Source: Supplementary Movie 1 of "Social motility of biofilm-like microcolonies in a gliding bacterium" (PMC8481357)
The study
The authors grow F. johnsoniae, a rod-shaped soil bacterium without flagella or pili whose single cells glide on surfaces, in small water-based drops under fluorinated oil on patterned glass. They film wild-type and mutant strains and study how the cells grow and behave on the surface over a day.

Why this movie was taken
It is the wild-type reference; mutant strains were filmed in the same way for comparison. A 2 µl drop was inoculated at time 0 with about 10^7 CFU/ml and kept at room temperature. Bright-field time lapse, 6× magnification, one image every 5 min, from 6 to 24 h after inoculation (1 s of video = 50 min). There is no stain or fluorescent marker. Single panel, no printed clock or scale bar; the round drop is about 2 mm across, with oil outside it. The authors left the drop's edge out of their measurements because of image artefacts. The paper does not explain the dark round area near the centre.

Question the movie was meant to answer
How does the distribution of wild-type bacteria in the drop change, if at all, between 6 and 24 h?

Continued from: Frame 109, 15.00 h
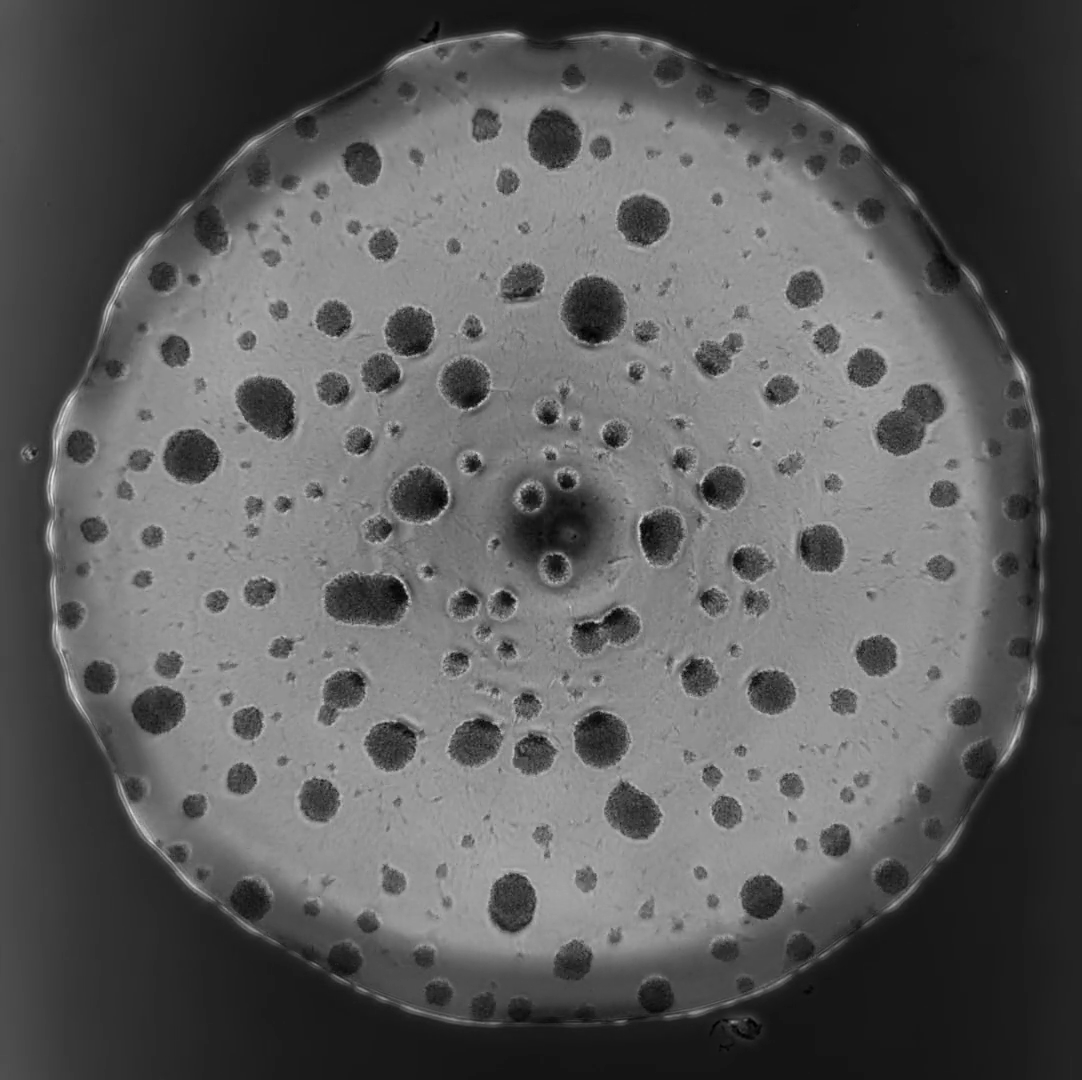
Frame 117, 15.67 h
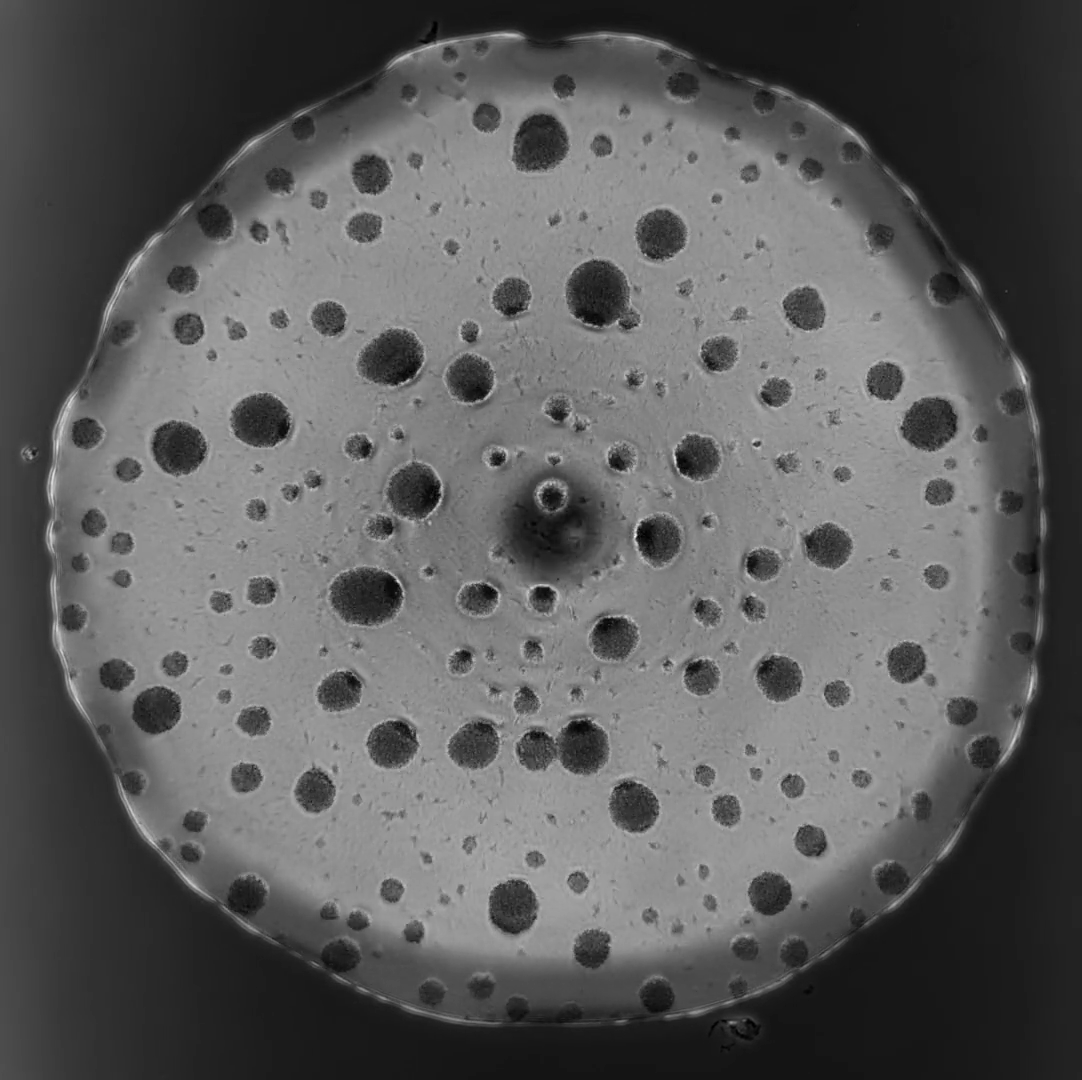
The population keeps coarsening by encounter and fusion. Upper left of the disc, three colonies join into a crooked chain by about 15.25 h and become one oval by 15.67 h. Near the upper right, two neighbours close a gap of a few tens of micrometres in about 20 minutes, join by 15.42 h and are almost round by 15.67 h. One of the disc colonies that was drifting apart fuses with another neighbour while its former companion moves farther away, again fitting wandering and chance contact.

The pinched pairs near the right rim and below the disc round up within about 25 minutes, yet the blunt capsule, made from only somewhat larger parents, is still oval after about 50. Size alone may therefore not set relaxation; packing, adhesion or grip on the glass probably differs between colonies. The rim-side pair's fused footprint is roughly a fifth smaller than its parents' combined, again suggesting piling or tighter packing. Fine streaks persist between colonies, so some cells probably remain outside them.

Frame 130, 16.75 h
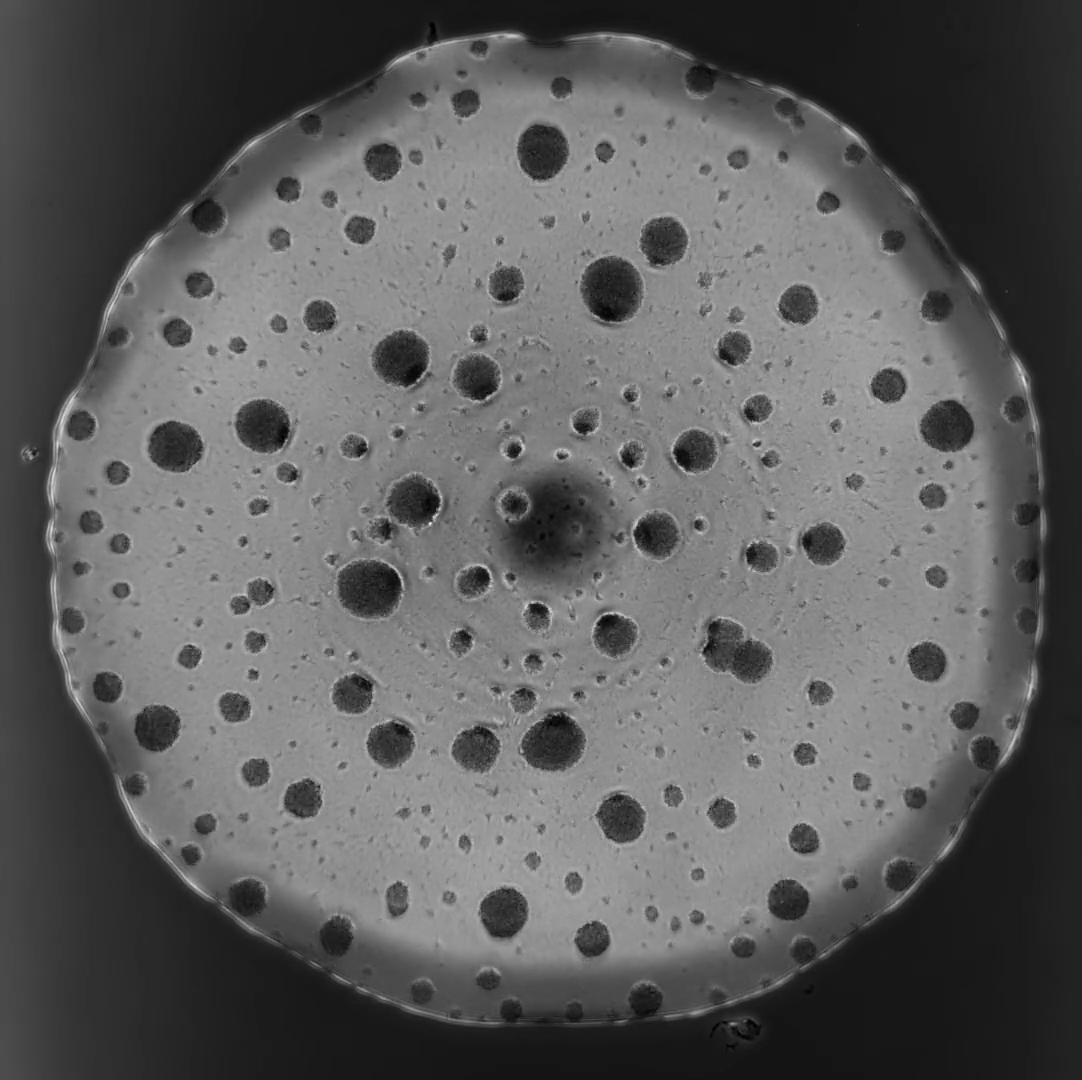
The population is now coarsening at one scale and clustering afresh at another. Right and below the disc, two small colonies fuse by 16.42 h, and by 16.75 h they and two larger neighbours have run together into one lobed mass. These colonies converged from different sides, so drop-wide drift cannot explain it. Crawling is likely, perhaps helped by cells bridging the gaps, or by local flow.

The pair below the disc fills its neck within about 10 minutes but needs most of an hour to round. The blunt capsule is nearly round by about 16.5 h, well over an hour after its parents met, so its rods were slow to rearrange rather than locked in place.

Meanwhile, compact specks multiply between colonies, most clearly within the disc, which had looked almost empty of them. At the same time nearly all unfused large colonies narrow, losing about a tenth of their footprint without darkening further. Tighter packing could contribute, but rods shed from colonies may be seeding the new micro-aggregates, as may cells left outside and their progeny. Recruitment has therefore not emptied the gaps: small clusters are being replenished while large ones merge.

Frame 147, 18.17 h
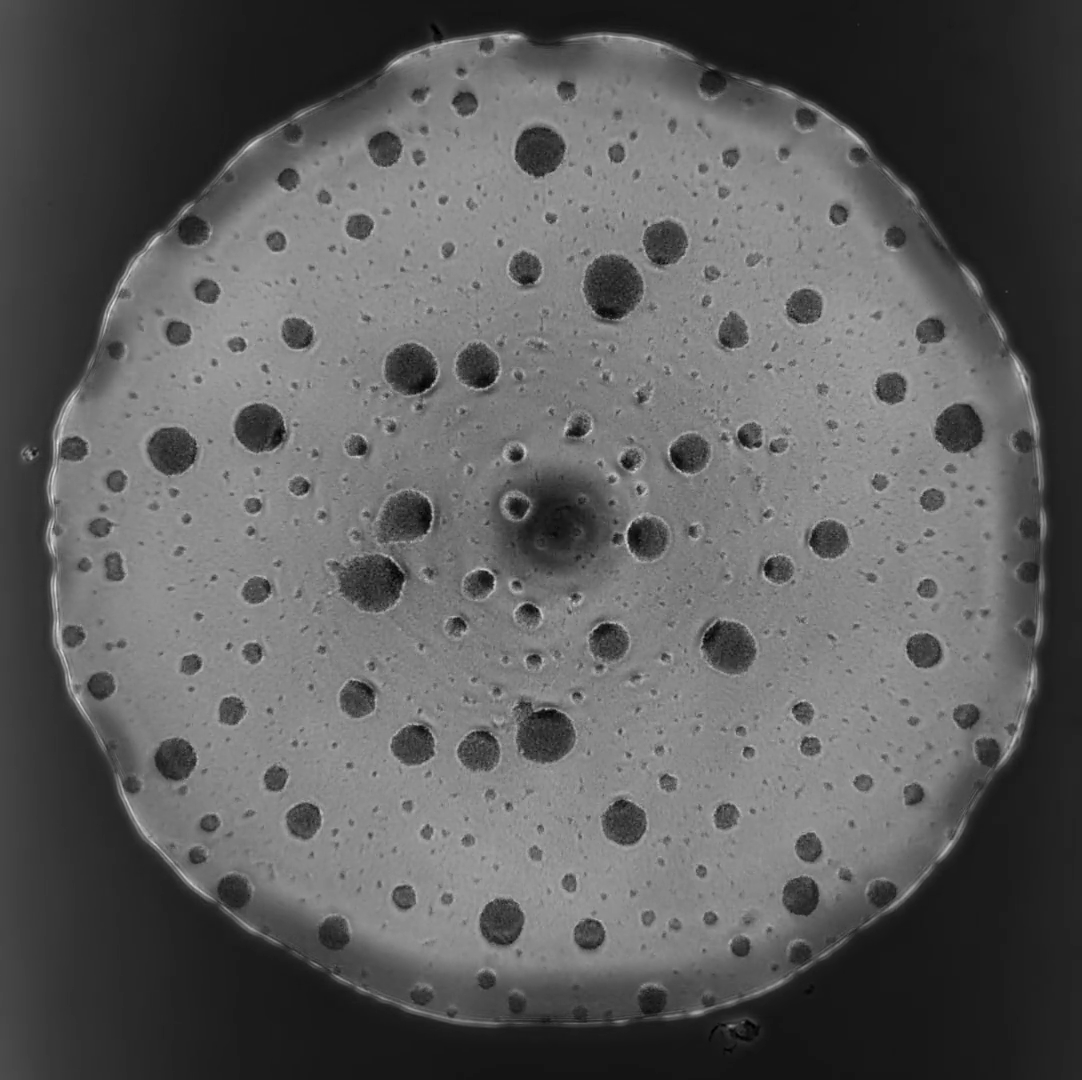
The established colonies are now losing bulk rather than growing, and mergers between large ones have become rare. Nearly every unfused large colony narrows, by about 16% in footprint, and also turns paler, near the disc and far from it alike, while a fixed debris speck beside the disc keeps its contrast. Packing or mounding should darken a colony, so rods are probably leaving. Specks multiply in the gaps over the same period, as expected if shed rods seed small clusters, although no departing stream is resolved.

Local uptake continues. The lobed mass right and below the disc loses its clefts by about 17.25 h, and is a single, slightly oval colony by 18.17 h. The colony left of the disc takes up small clusters by 17.25 h but keeps its tapered tip for nearly an hour, whereas one above it draws in a similar bump within about 40 minutes. Packing or grip on the glass probably varies.

The tapered colony and the larger one below it close most of their gap without visibly joining. Colonies have slowed to about 0.15 µm/min, so contacts are fewer. The larger one, and a colony below the disc, gain tufts from about 17.9 h, probably by capturing clusters.

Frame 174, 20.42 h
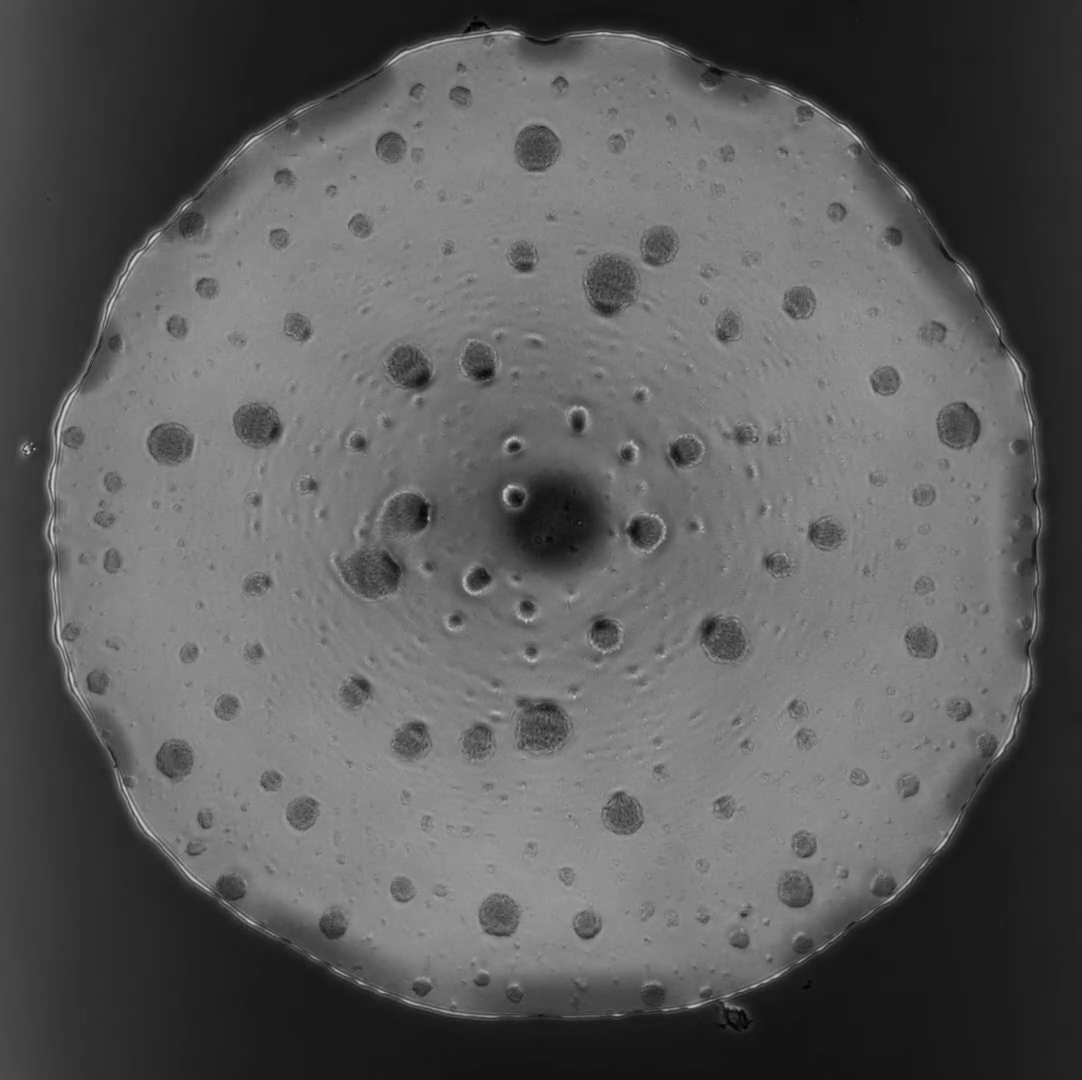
The colonies have stopped coarsening and nearly stopped moving: I see no merger between large colonies, and even close pairs stay apart, including the tapered colony and its larger neighbour left of the disc. Relative to one another they now creep only about 0.04 µm/min. Limiting nutrients or oxygen could reduce the energy for gliding, while stronger adhesion to glass or a stiffer matrix could also hold colonies in place; the movie cannot separate these. The colony below the disc takes its tuft into a broad shoulder by about 19.3 h, then stays blunt-sided for the next hour. One blunt corner lies on the fixed marks seen there at the start, so it may be pinned.

The colonies also keep narrowing, by about a quarter in footprint, and grow much paler, while many specks fade from view. Ripples spread around the darkening disc and blur debris there, so optics explain part of this near the centre. Yet colonies far from the ripples fade at least as much, while a fixed speck near the rim stays crisp, so cells are probably still leaving or the mounds are thinning. The pale crescent beside the tapered colony could be loosened cells or refraction.

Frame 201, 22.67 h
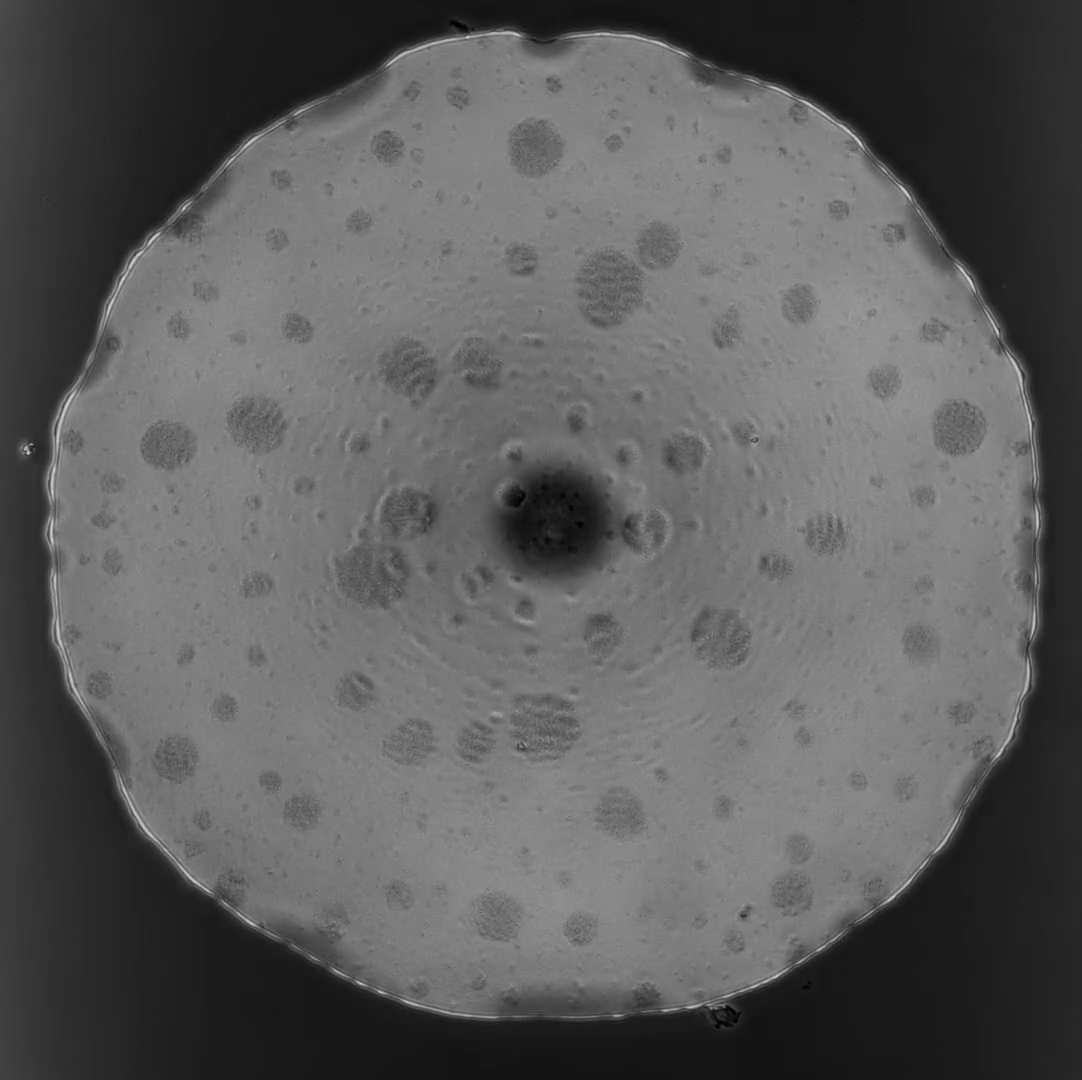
The colonies are no longer coarsening and now appear to be relaxing and spreading where they sit. From about 21.5 h, and most clearly after 21.9 h, large colonies widen by roughly a fifth, turn paler and lose their crisp, refractile edges, yet their centres barely move. The pair above and right of the disc nearly meets because both colonies broaden, with no sign of the tightening that followed earlier fusions. The fixed marks beneath the large colony below the disc begin to show through it, which fits a thinning body.

This reverses the compaction seen before. Mounded rods are probably slumping outward, and some may be leaving, as cell-cell adhesion weakens or matrix is degraded; continued division seems less likely, since growth alone should not make colonies paler. Starvation, low oxygen or a regulated dispersal programme could trigger it, but the movie shows none of these.

Colonies far from the ripples around the disc widen and pale too, while a fixed speck near the rim stays crisp, so drop-wide defocus is unlikely to be the main cause. Near the disc, optics could still exaggerate the widening, and the internal stripes are probably optical. No stream of departing cells is resolved.

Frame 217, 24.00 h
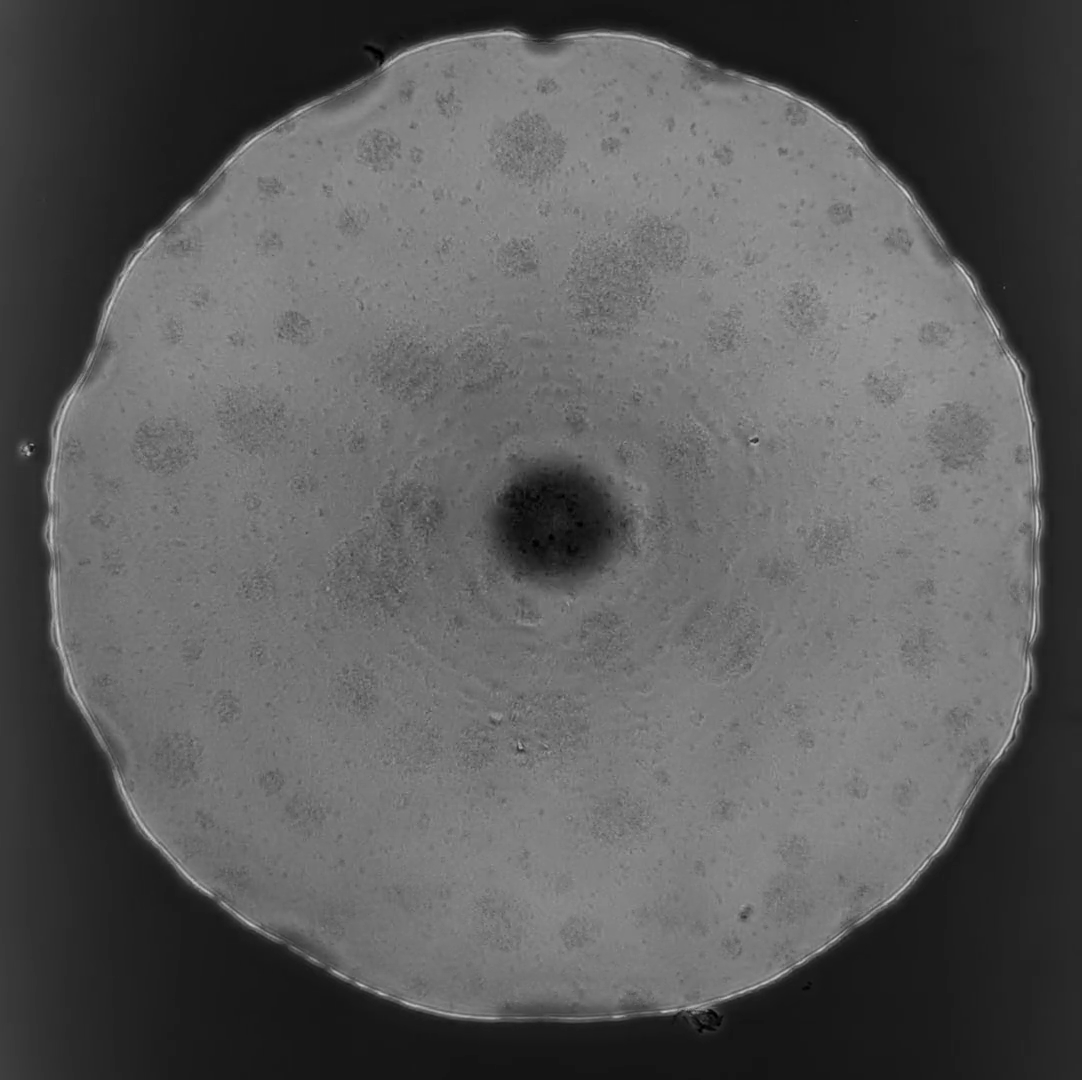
The colonies are now coming apart, returning the population toward a dispersed state. Loosening continues gradually from 22.67 h, and after about 23.3 h many large colonies turn into ragged, grainy patches. Most become a fifth or so wider, some over a third, while their centres stay put. The pair above and right of the disc now overlaps at its edges but does not neck or round up, so the effective surface tension that drove earlier fusions has probably collapsed.

Fine grain also increases in the gaps, suggesting that cells or small clumps are leaving as well as slumping outward. Debris and glass marks are sharp at 24 h, which argues against simple defocus. Some small clusters stay compact, so the loss is uneven.

Weaker adhesion or matrix breakdown could release the rods; lysis could add to the fading. In a drop treated with CCCP, whose colonies had stopped crawling, the colonies spread into similar grainy patches between about 20.5 and 22 h, so colony crawling is not needed for release, though the drug may have worn off. In other work such colonies eventually disperse into single cells (PMC10936215). Over 18 h, the wild type thus aggregates, coarsens by fusion, then disperses; the trigger remains unknown.

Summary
Wild-type *F. johnsoniae* rods share a closed drop with finite nutrients. In other work, they glide using proton-driven motors and secreted surface adhesins such as SprB (PMC8986121); here, the same rods probably supply both movement and cohesion. At 6 h the population looked finely dispersed. Loose patches came and went from about 6.5-7 h, aggregates filled the drop by 8.25 h, and by 10.5 h they had linked into chains and dense colonies. From about 11 to 17 h, colonies rounded up, crawled in different directions, fastest near 14-14.5 h at about 0.5 µm/min, and fused. By 15 h many were compact and nearly circular, up to about 140 µm wide, behaving like sticky droplets whose rods could still rearrange. From about 16 h the large colonies narrowed, from about 17 h they also paled, and small clusters multiplied between them. Crawling and large mergers became rare by 18.17 h and had virtually stopped by about 20.4 h. From about 21.5 h colonies loosened where they sat, and by 24 h most large ones were pale, grainy patches. What triggers assembly or loosening is not shown.

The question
The distribution changes strongly and largely reverses. Cells are dispersed at 6 h, irregularly clustered by 11.92 h, concentrated in round colonies by 15 h, and in well-separated, shrinking colonies with many small clusters between them at 18.17 h. By 24 h the large colonies are diffuse patches, with some small clusters still compact, so dispersal is incomplete. The movie answers the question clearly for the overall sequence, but only partly for cell numbers and departure: single cells and colony height are unresolved, refraction affects the centre and late contrast, and the rim is unreliable. Companion movies point to mechanism: a gldD drop forms no aggregates, and colonies treated with CCCP neither crawl nor round up. The gliding apparatus and the proton gradient therefore appear necessary, but gliding is not separated from type IX secretion.

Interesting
1. Colonies fuse like viscous drops, but relaxation varies: necks fill within minutes and some pairs are nearly round in half an hour, while the capsule left of the disc at 15.00 h took well over an hour. Packing, matrix or grip on glass may differ between colonies. The variation is fairly certain, its cause is not. Because CCCP-treated colonies stay unrounded, the fluidity is probably active. Tracking labelled rods inside fusing wild-type and adhesin-mutant colonies would test this.

2. Large colonies lose footprint from about 16 h, hours before they visibly loosen, while small clusters multiply between them. Rods shed by colonies could seed the clusters, as could unrecruited cells or their progeny. Confidence is fairly high for the shrinkage up to 18 h, moderate for shedding. Mixing in a few fluorescent cells and following them would identify the source.

3. Large colonies loosen in place, while some small clusters stay compact at 24 h. Oxygen or nutrient shortage within large colonies could trigger release, or adhesion could fail unevenly. CCCP-treated colonies also loosen without having crawled, so crawling is probably not required. I am confident of the pattern but unsure of any size rule. Oxygen sensors, viability dyes and adding fresh medium at about 20 h would separate starvation, lysis and active dispersal.

